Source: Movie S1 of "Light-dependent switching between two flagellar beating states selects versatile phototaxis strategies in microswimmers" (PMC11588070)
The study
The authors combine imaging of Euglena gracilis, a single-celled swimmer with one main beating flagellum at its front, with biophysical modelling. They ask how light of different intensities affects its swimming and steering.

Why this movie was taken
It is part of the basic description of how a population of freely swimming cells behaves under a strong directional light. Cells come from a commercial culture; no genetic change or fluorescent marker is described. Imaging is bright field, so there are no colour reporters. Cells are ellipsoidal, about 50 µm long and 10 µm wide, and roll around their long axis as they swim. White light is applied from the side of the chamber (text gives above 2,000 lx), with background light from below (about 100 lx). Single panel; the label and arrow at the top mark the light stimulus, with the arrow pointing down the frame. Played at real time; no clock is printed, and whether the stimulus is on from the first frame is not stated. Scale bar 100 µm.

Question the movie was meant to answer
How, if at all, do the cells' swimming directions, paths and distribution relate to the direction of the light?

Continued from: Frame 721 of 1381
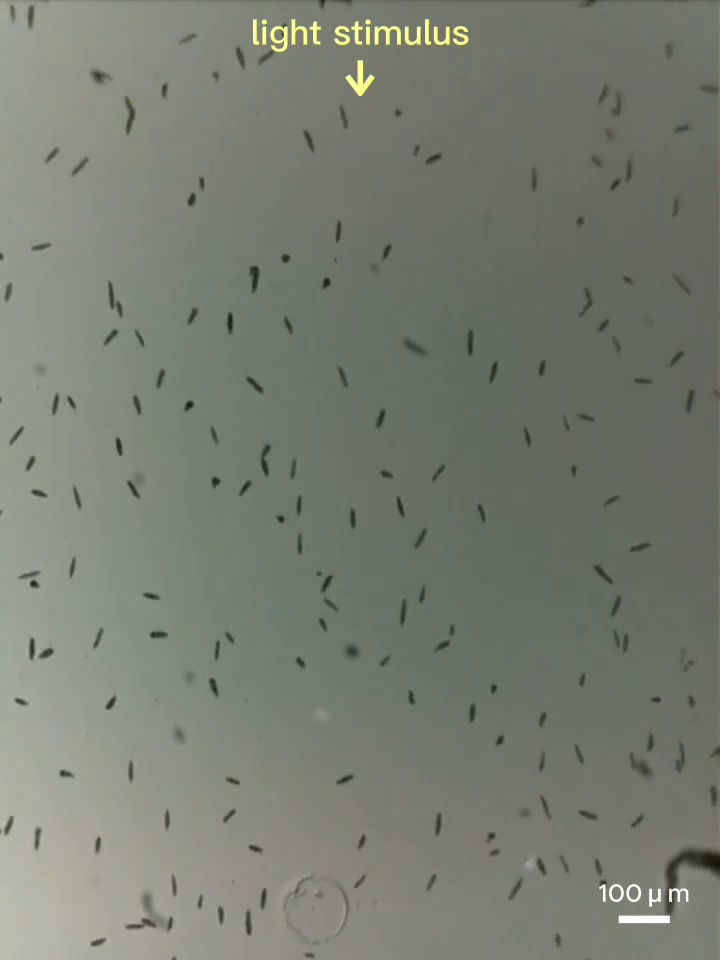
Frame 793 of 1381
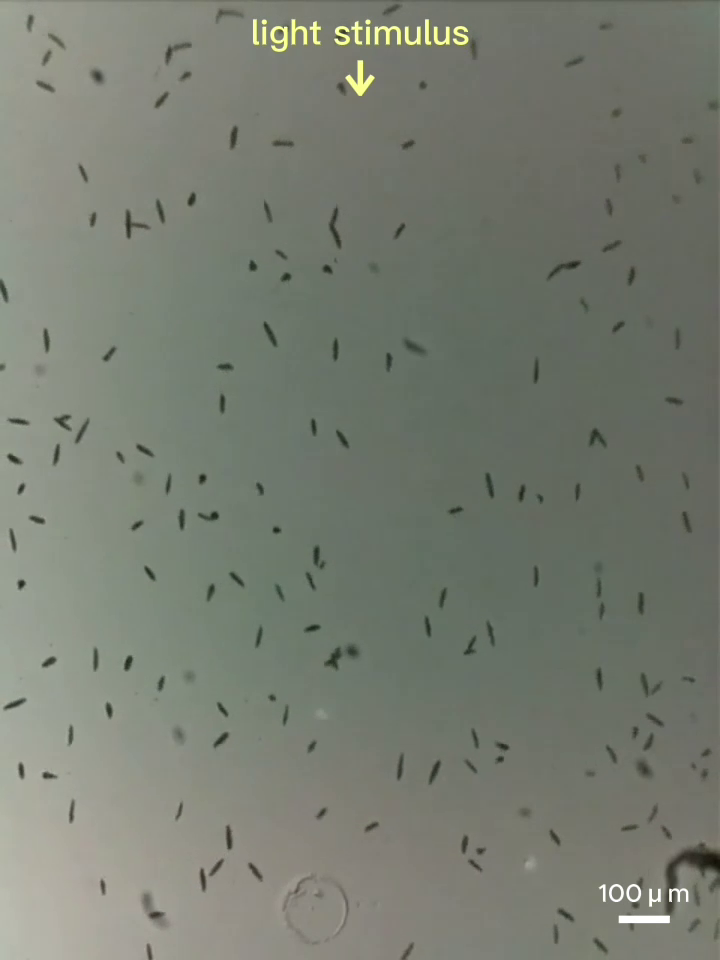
The partial avoidance of light persists, and it now extends beyond the fast runners. Two cells, one in each half, swim almost straight away from the light for about six body lengths at steady pace, so neither is still visibly correcting its course.

Between these extremes, one short, dot-like cell moves steadily in the same direction for about three body lengths while staying short. This corrects my tendency to treat short cells as stationary. It is probably rounded or steeply tilted yet still swimming, since another dot-like cell near it shifts only slightly and a third near the edge of the field stays put, which argues against uniform flow.

Turning cells differ too. One repeatedly changes orientation while edging about three body lengths away from the light, so weak net thrust can accompany strong turning. Another stays crosswise and nearly in place. If light biases this slow travel, steering need not require a straight run, but these few tracks cannot show that. The bias begins to show in where cells are: about 20 tracked cells cross the midline away from the light and none the other way, and the lit half thins from about 84 to 75 cells while the far half holds near 95.

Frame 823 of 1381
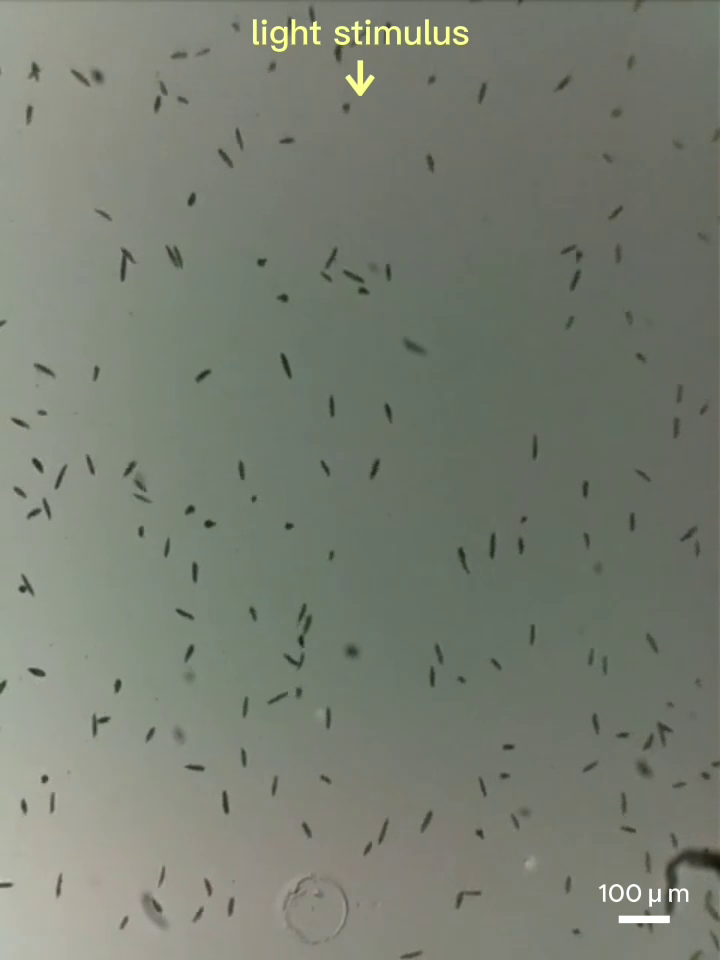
Most cells I can follow still swim away from the light, in both halves and alongside one another. Several runners advance about two to three body lengths in parallel, bodies near the light axis. Between them, a dot-like cell in the lit half stays exactly put and another in the far half barely moves as a runner reaches and overlaps it, so swimming explains the bias better than bulk flow. The lit half continues to thin, to about 68 cells against 96 in the far half.

One far-half cell starts crosswise, comes near the light axis early, then advances about two body lengths away. Flagellar steering could do this, but a widely wobbling cell could look the same.

Two neighbours near the far side keep turning: one passes from upright through crosswise to upright again while moving about a body length, and the other swings through similar views almost in place. Their flagella are active but yield little net travel. Near the lit side, one cell probably swims obliquely toward the light, so avoidance remains partial.

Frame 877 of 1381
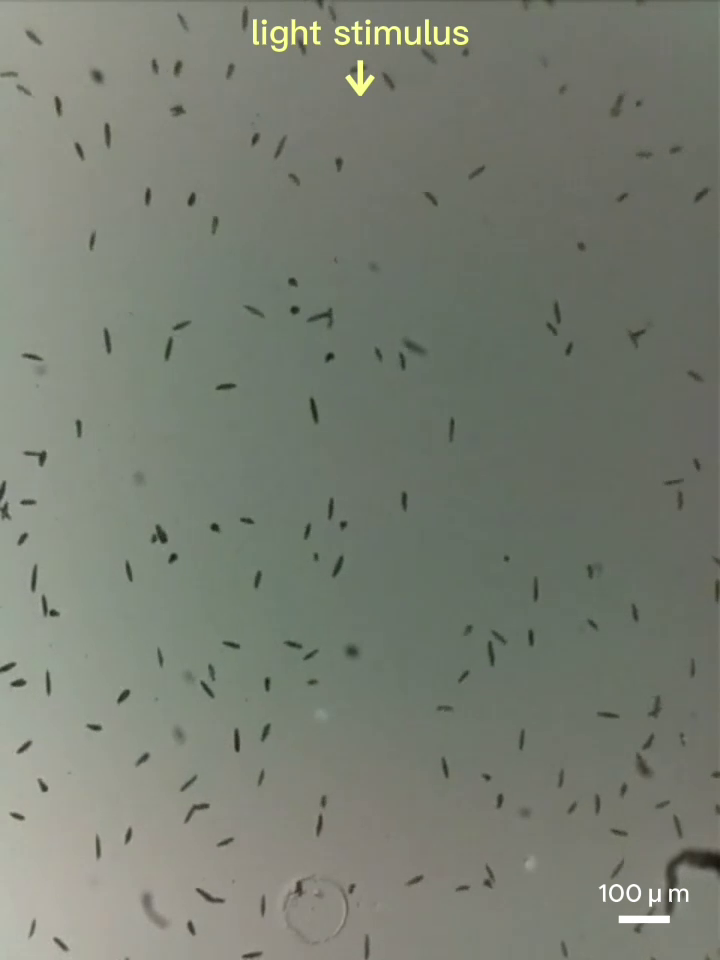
The away-from-light bias continues through steady swimming. In the far half, two neighbouring runners and two near the field's midline cover about four body lengths nearly straight down the light axis, and another goes about five. None visibly corrects its course, as expected if they are already aligned, when little roll-timed shading would remain to steer by.

One runner overtakes a slower cell also heading away. The slower cell's axis rocks between oblique and upright yet it advances about three body lengths, consistent with rolling with a wide wobble. Rocking therefore need not prevent travel along the light axis.

Short, dot-like cells diverge strikingly. Of three neighbours, one drifts about two body lengths away from the light, another moves a similar distance crosswise, and the third barely moves. Uniform flow cannot explain this; flagellar swimming while rounded or steeply tilted probably can. Two extended cells still turn within about a body length. The lit half remains occupied but holds only about 66 cells to the far half's 97, so cells leaving it are no longer fully replaced.

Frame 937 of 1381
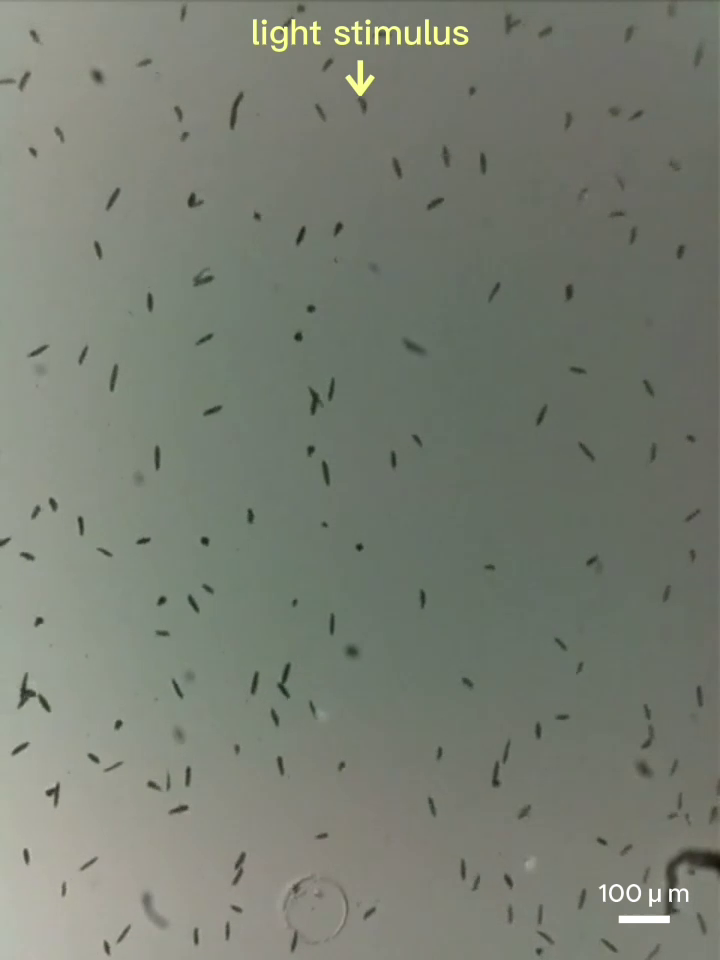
The population still swims mostly away from the light, yet one clear opposing track shows that this avoidance is incomplete. In the far half, two neighbouring cells travel about five body lengths away, one almost straight and the other obliquely. Among such runners, another cell probably swims more than two body lengths straight toward the light, its axis rocking slightly. Cells this close receive similar light, so differences in sensitivity or adaptation may matter; this cell may also be shaded too little per roll to correct its heading.

Two neighbours starting oblique or crosswise diverge: one comes near the light axis and moves away about two body lengths, as flagellar steering could produce, while the other keeps swinging as it drifts slightly less.

A dot-like cell travels about four body lengths away without elongating, strengthening the case that short cells can swim. Two nearby dot-like cells shift only about one, so weak flow could contribute to the slowest shifts but not explain the runners. The lit half remains occupied but sparser than the far half, about 68 cells to 89.

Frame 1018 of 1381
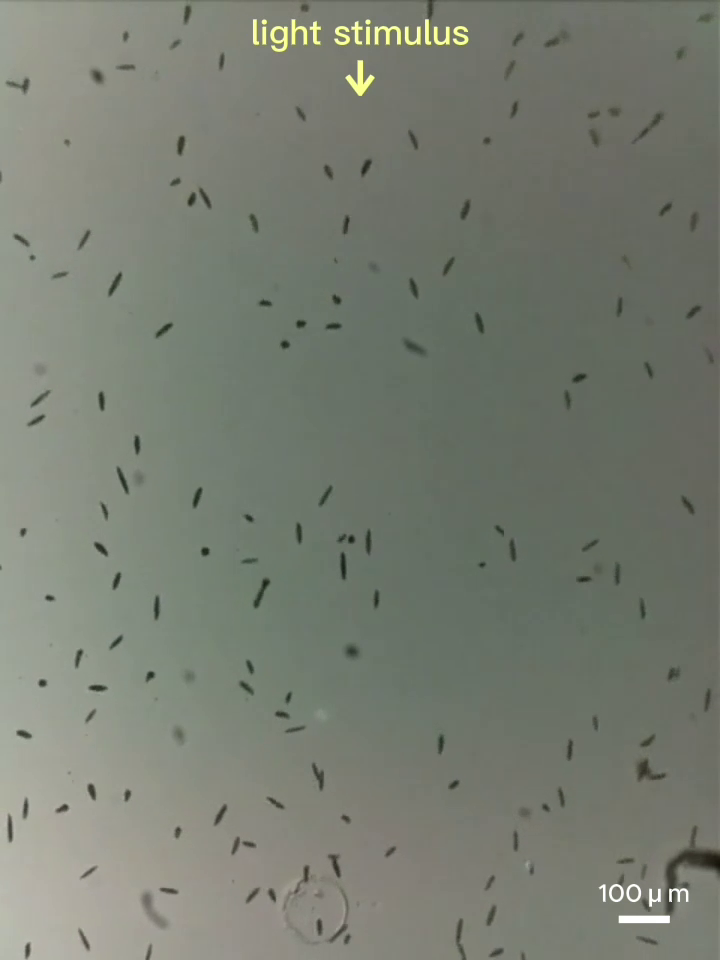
The population keeps its partial avoidance of light, but a few fully followed cells swim the other way. In the far half, a runner travels about six body lengths straight away at steady pace. A pair of neighbours swims one behind the other for about four, slanting slightly sideways. About a body length from this pair, a single cell moves more than three body lengths toward the light, its axis rocking as rolling would produce, without turning back, and nearer the field's edge another goes about seven.

These tracks strengthen the earlier, less certain opposing one and argue against a shared current. The wobble probably exposes the receptor unevenly during each roll, so steering must be weak, adapted or differently tuned in these cells; movement alone cannot say which.

Two short cells nearby travel about two to three body lengths away without elongating, one slowing late, while another barely shifts. Short shape therefore does not mean arrest. The lit half is down to about 61 cells against 89 in the far half, as expected if departures away from the light outpace arrivals.

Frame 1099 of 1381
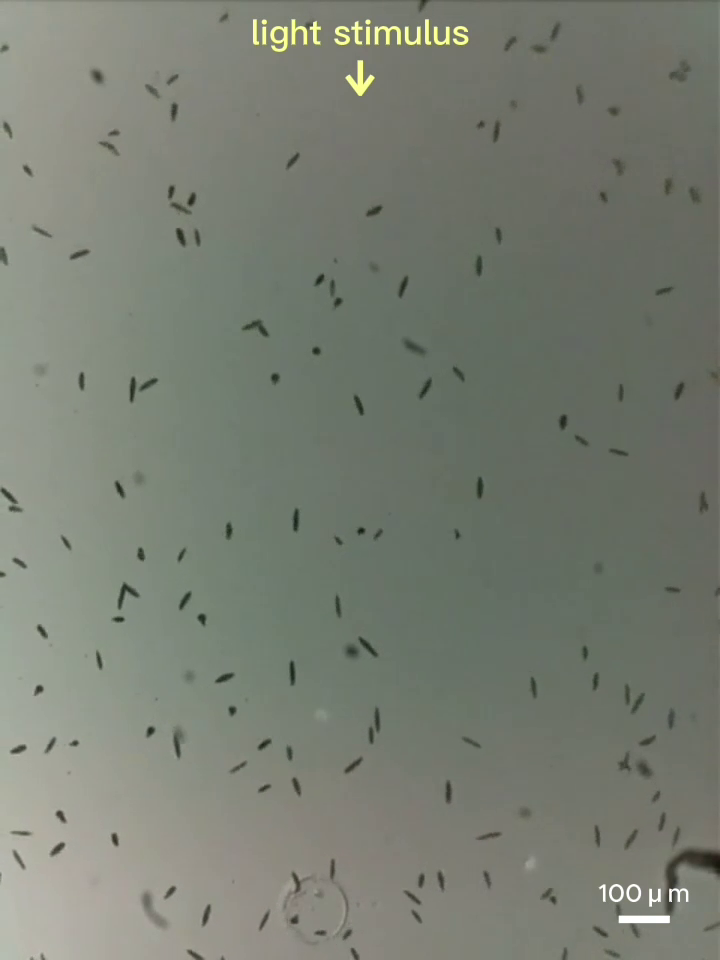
The population keeps its partial avoidance of light, and three cells meeting in the far half show how independently the members steer. A runner swims about five body lengths away from the light. Its path crosses that of a cell swimming crosswise for about five, just as the latter passes a slow, short cell. All three overlap and then continue, with no lasting deflection, so contact or crowding does not explain their different headings. The crosswise swimmer tilts slightly lightward only at the end, with no correction away from the light despite probable shading at each roll. Near them another cell runs about seven body lengths obliquely toward the light, also without turning back.

Another short cell travels about five body lengths away, nearly matching the runner, while a dot-like neighbour barely moves. The travelling cell stays short and in focus, which favours a contracted, pear-like body over steep tilt; its flagellum can evidently still generate strong thrust. Near the midline, a runner covers six to seven body lengths straight away at steady pace. The lit half remains occupied but sparser than the far half, about 58 cells to 85.

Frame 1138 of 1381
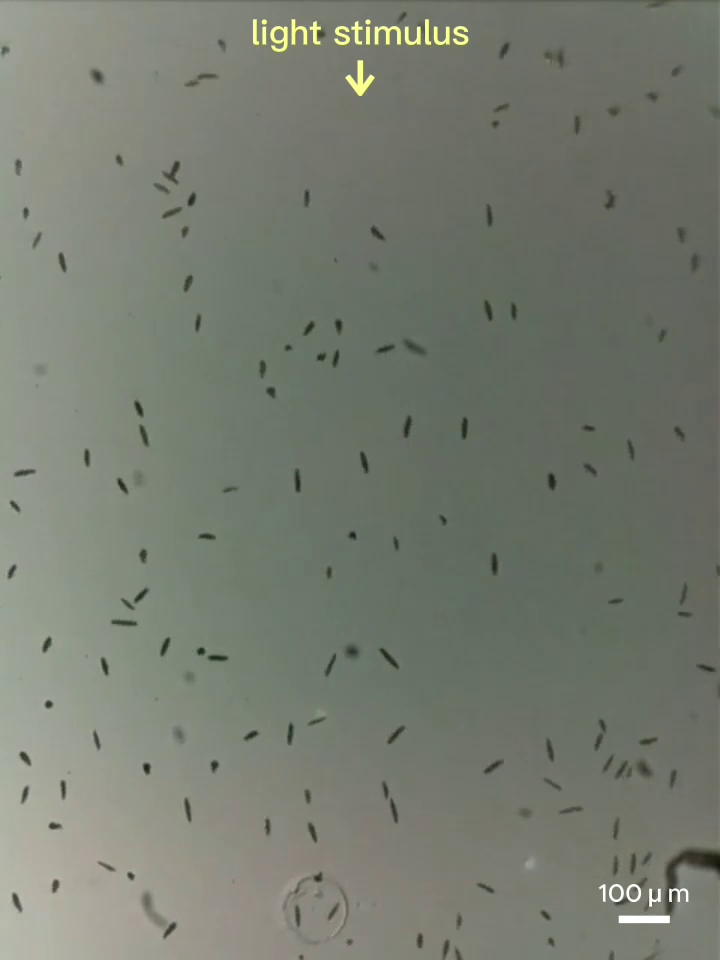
The population keeps its partial avoidance of light, and a former knot of three cells in the far half separates by behaviour. One starts crosswise, swings near the light axis, then travels about two body lengths away, rocking to both sides. This fits flagellar steering, though a wide wobble could mimic it. Its two neighbours keep turning within about a body length, one from upright through both diagonals to crosswise, so their beating yields torque but little thrust.

Aligned cells also differ in pace. In the lit half, one runner swims about three body lengths away and draws level with another that covers under two. Near the midline, an upright cell edges about one and a half body lengths toward the light without reversing, while runners on either side head away.

Short cells again move unequally: one travels over two body lengths away, another about one and a half, and a third barely shifts. Varying flagellar thrust or wall contact could explain this; uniform flow could not.

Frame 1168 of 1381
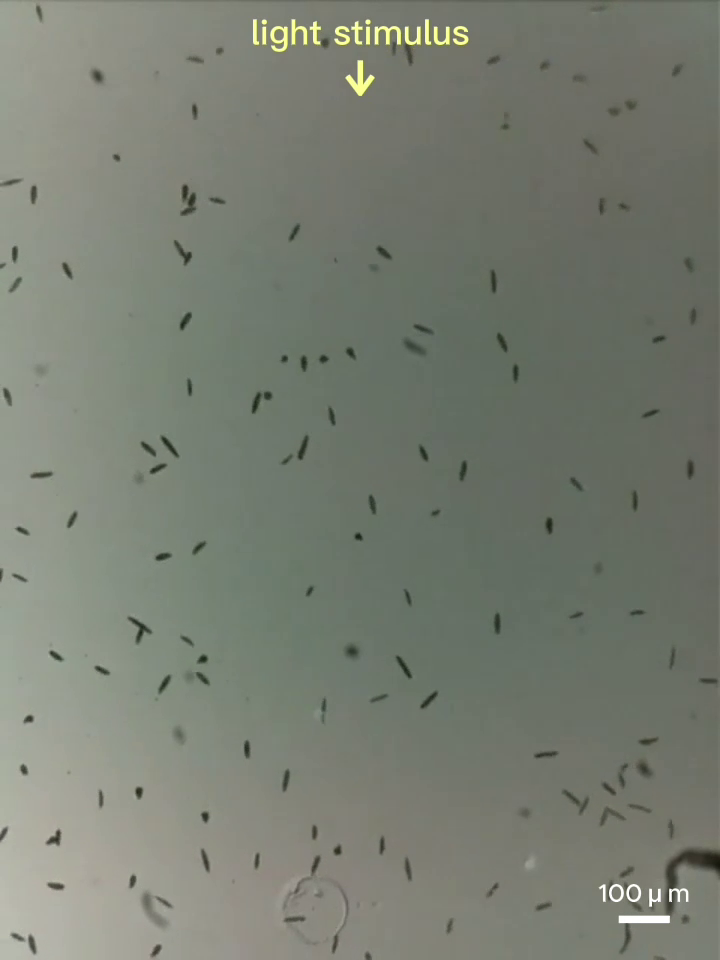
The population still swims partly away from the light, and one cell now shows turning that is sustained in a single sense. In the far half, a long cell starts crosswise and spins through upright, back to crosswise and on to oblique, well over half a turn, while shifting less than a body length. Steady flagellar torque explains this better than rocking or random jostling, though a held cell end could provide a pivot. A cell beside it holds an oblique axis and swims nearly three body lengths sideways and away, so local light or flow cannot alone set their behaviour.

Another cell goes almost two body lengths away, its axis alternating repeatedly between upright and slanted, probably by rolling, though coarse sampling prevents a reliable rate. Several short cells again differ: one travels about two body lengths away, another one, and a third stays put. Both halves remain occupied.

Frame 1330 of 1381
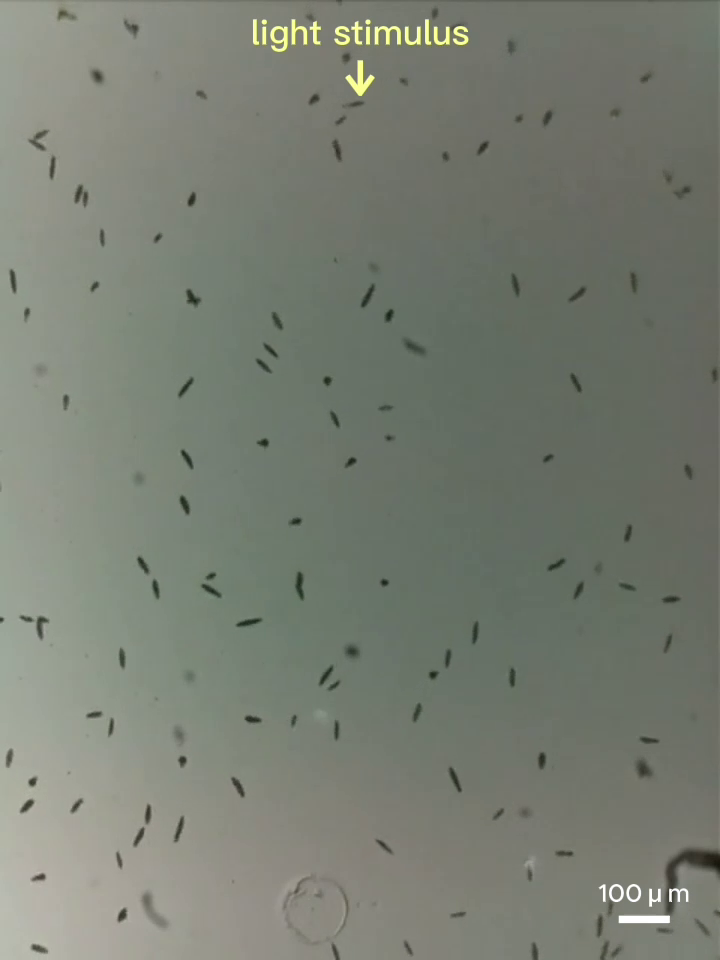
The partial avoidance of light persists, and one cell now shows its course turning onto the light axis. In the far half, a long cell first moves obliquely, then within about a third of the interval its body and path swing to point away from the light. It holds that heading to the end, covering about eight body lengths while its axis rocks slightly. Flagellar steering timed to receptor shading would act this way, correcting an oblique heading and fading once the cell is aligned, though a chance turn is possible. It is the cell that was spinning just before, followed without a break, so it was not permanently held at one end and the same flagellum passes from turning to thrust.

Close by, a dot-like cell barely shifts at first, then speeds up and travels about four body lengths away, staying short. Its thrust probably rose, or it came free of the wall; steady flow would not produce this delayed start. Dot-like cells that stay put may thus be pausing.

The loose group near the far corner has largely dispersed, and both halves remain occupied.

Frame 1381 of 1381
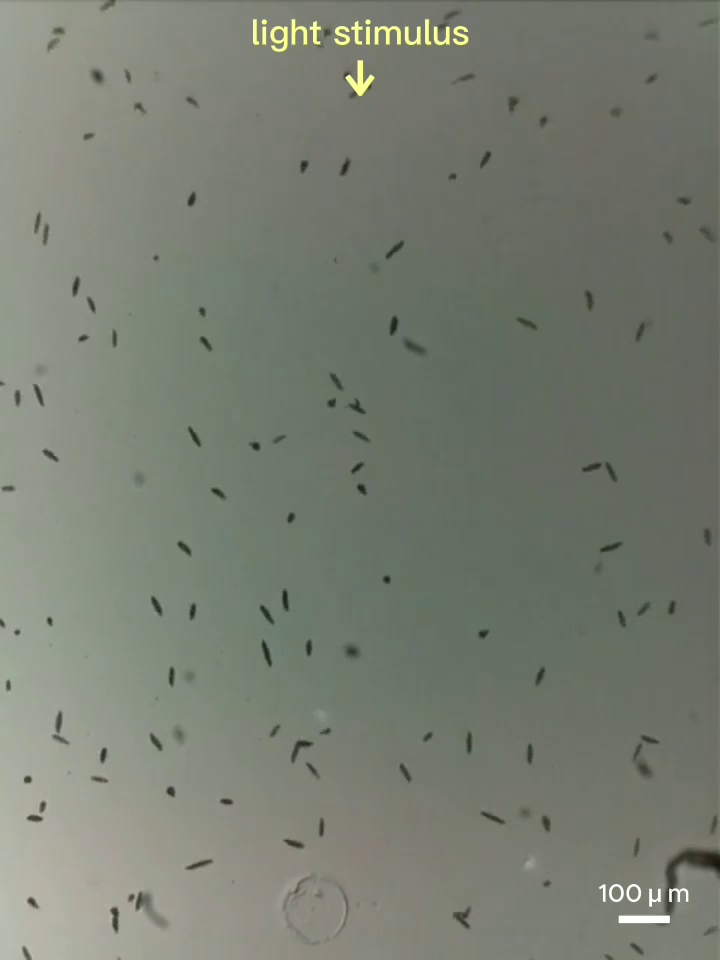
The population ends the movie still partly avoiding the light, with further signs that cells steer onto the light axis. In the far half, a long cell starts crosswise, swings to point along the axis almost on the spot, then swims just over a body length away from the light. A neighbour turns through short and crosswise views before moving off similarly. This order fits flagellar turning torque giving way to thrust as roll-timed shading fades, though chance turning is not excluded. Two aligned runners cover about three and a half body lengths away; one rocks repeatedly about its path, as in rolling.

Others resist this pattern. A crosswise swimmer goes over two body lengths sideways, edging only slightly away. Two overlapping cells separate: one travels away while the other keeps swinging between upright and crosswise.

Taken together, the movie supports a biased but incomplete negative phototaxis. Random headings before the side light came on near frame 50, and the bias that followed, tie the response to that light. The lit half thins from about 90 cells at frame 688 to 57 now, but the far half later falls too, to 66, because cells swim on out of view, so no crowd forms. One onset, with no light-off or reversed light, still leaves the steering mechanism unproven.

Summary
Each *Euglena* swims by beating one flagellum while its body rolls. From other work, roll-timed shading of a photoreceptor near the flagellar base converts side light into a pulsed signal that can steer the cell; receptor, cAMP and flagellum are not visible here. No clock is printed, so times are frame numbers.

Before about frame 50 the side light is off and headings are random: runners go toward, away and across in the proportions chance would give (1–49). Between frames 49 and 52 cells pale and out-of-focus specks flip from dark to bright, so the light comes on. Cells heading toward it soon slow or turn while most heading away keep their course (100), and the bias spreads through both halves (133). Many cells then stop travelling and turn; runners fall from about 80% of cells to about 40% near frames 241–301 (259, 433). Travel recovers to about 70% by 571–688, now with roughly eight in ten runners heading away and very few toward. Axial alignment is strongest around 721–1018. About 15 frames are probably missing between 571 and 574. The lit half thins first, from about 90 cells at 688 to 60 by 1018–1099, while the far half holds near 90; later the far half falls too, leaving about a third fewer cells in all. Late on, some cells swing onto the light axis and then run away (1330, 1381).

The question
Swimming directions clearly relate to the light. Headings are random before it, and within about 50 frames runners going away outnumber those going toward several-fold; later the ratio exceeds ten to one in most intervals. Paths are often nearly straight along the axis (688, 793, 877, 1330). This is negative phototaxis, preceded by a phase of widespread turning. It is incomplete: some cells swim toward the light (937, 1018, 1099), crosswise (688, 1099) or keep turning (571, 1168). Slow cells show no common drift, so flow does not carry the runners. Distribution changes less than direction: cells cross the midline almost only away from the light and the lit half thins, but cells enter and leave the field and none accumulate at the far side. The pre-light frames serve as a control for onset; without light-off, reversed light or visible flagella, the steering mechanism remains unproven.

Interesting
1. Turning rises after light onset, then gives way to running while the light stays on (259, 433, 571), and one cell followed without a break spins, aligns and runs away (1168, 1330). This could mean flagellar beating switches between torque and thrust as the cell adapts or aligns; a magnified movie from the same study, labelled with swimming and turning beats, shows one cell reversing away from light in this way. I am sure of the behaviour, unsure whether adaptation or alignment ends the turning; wall contact could contribute in some cells. High-speed flagellar imaging away from walls, with light steps and photoreceptor knockdown, would test it.

2. Short, dot-like cells can travel several body lengths, sometimes nearly matching runners (937, 1099, 1330). Contraction may therefore not stop propulsion. I am moderately sure, since steep tilt can mimic shortening. Three-dimensional tracking with flagellar imaging would test it. At least one short cell stays at the same spot for most of the movie, so some are probably stuck.

3. Crosswise, oblique and even light-bound swimmers sometimes hold course for many body lengths without correcting (259, 688, 1018, 1099). They may differ in sensitivity or adaptation. I am sure of the tracks, unsure why. Following single cells through repeated intensity changes and light reversals would separate lasting differences from temporary states.

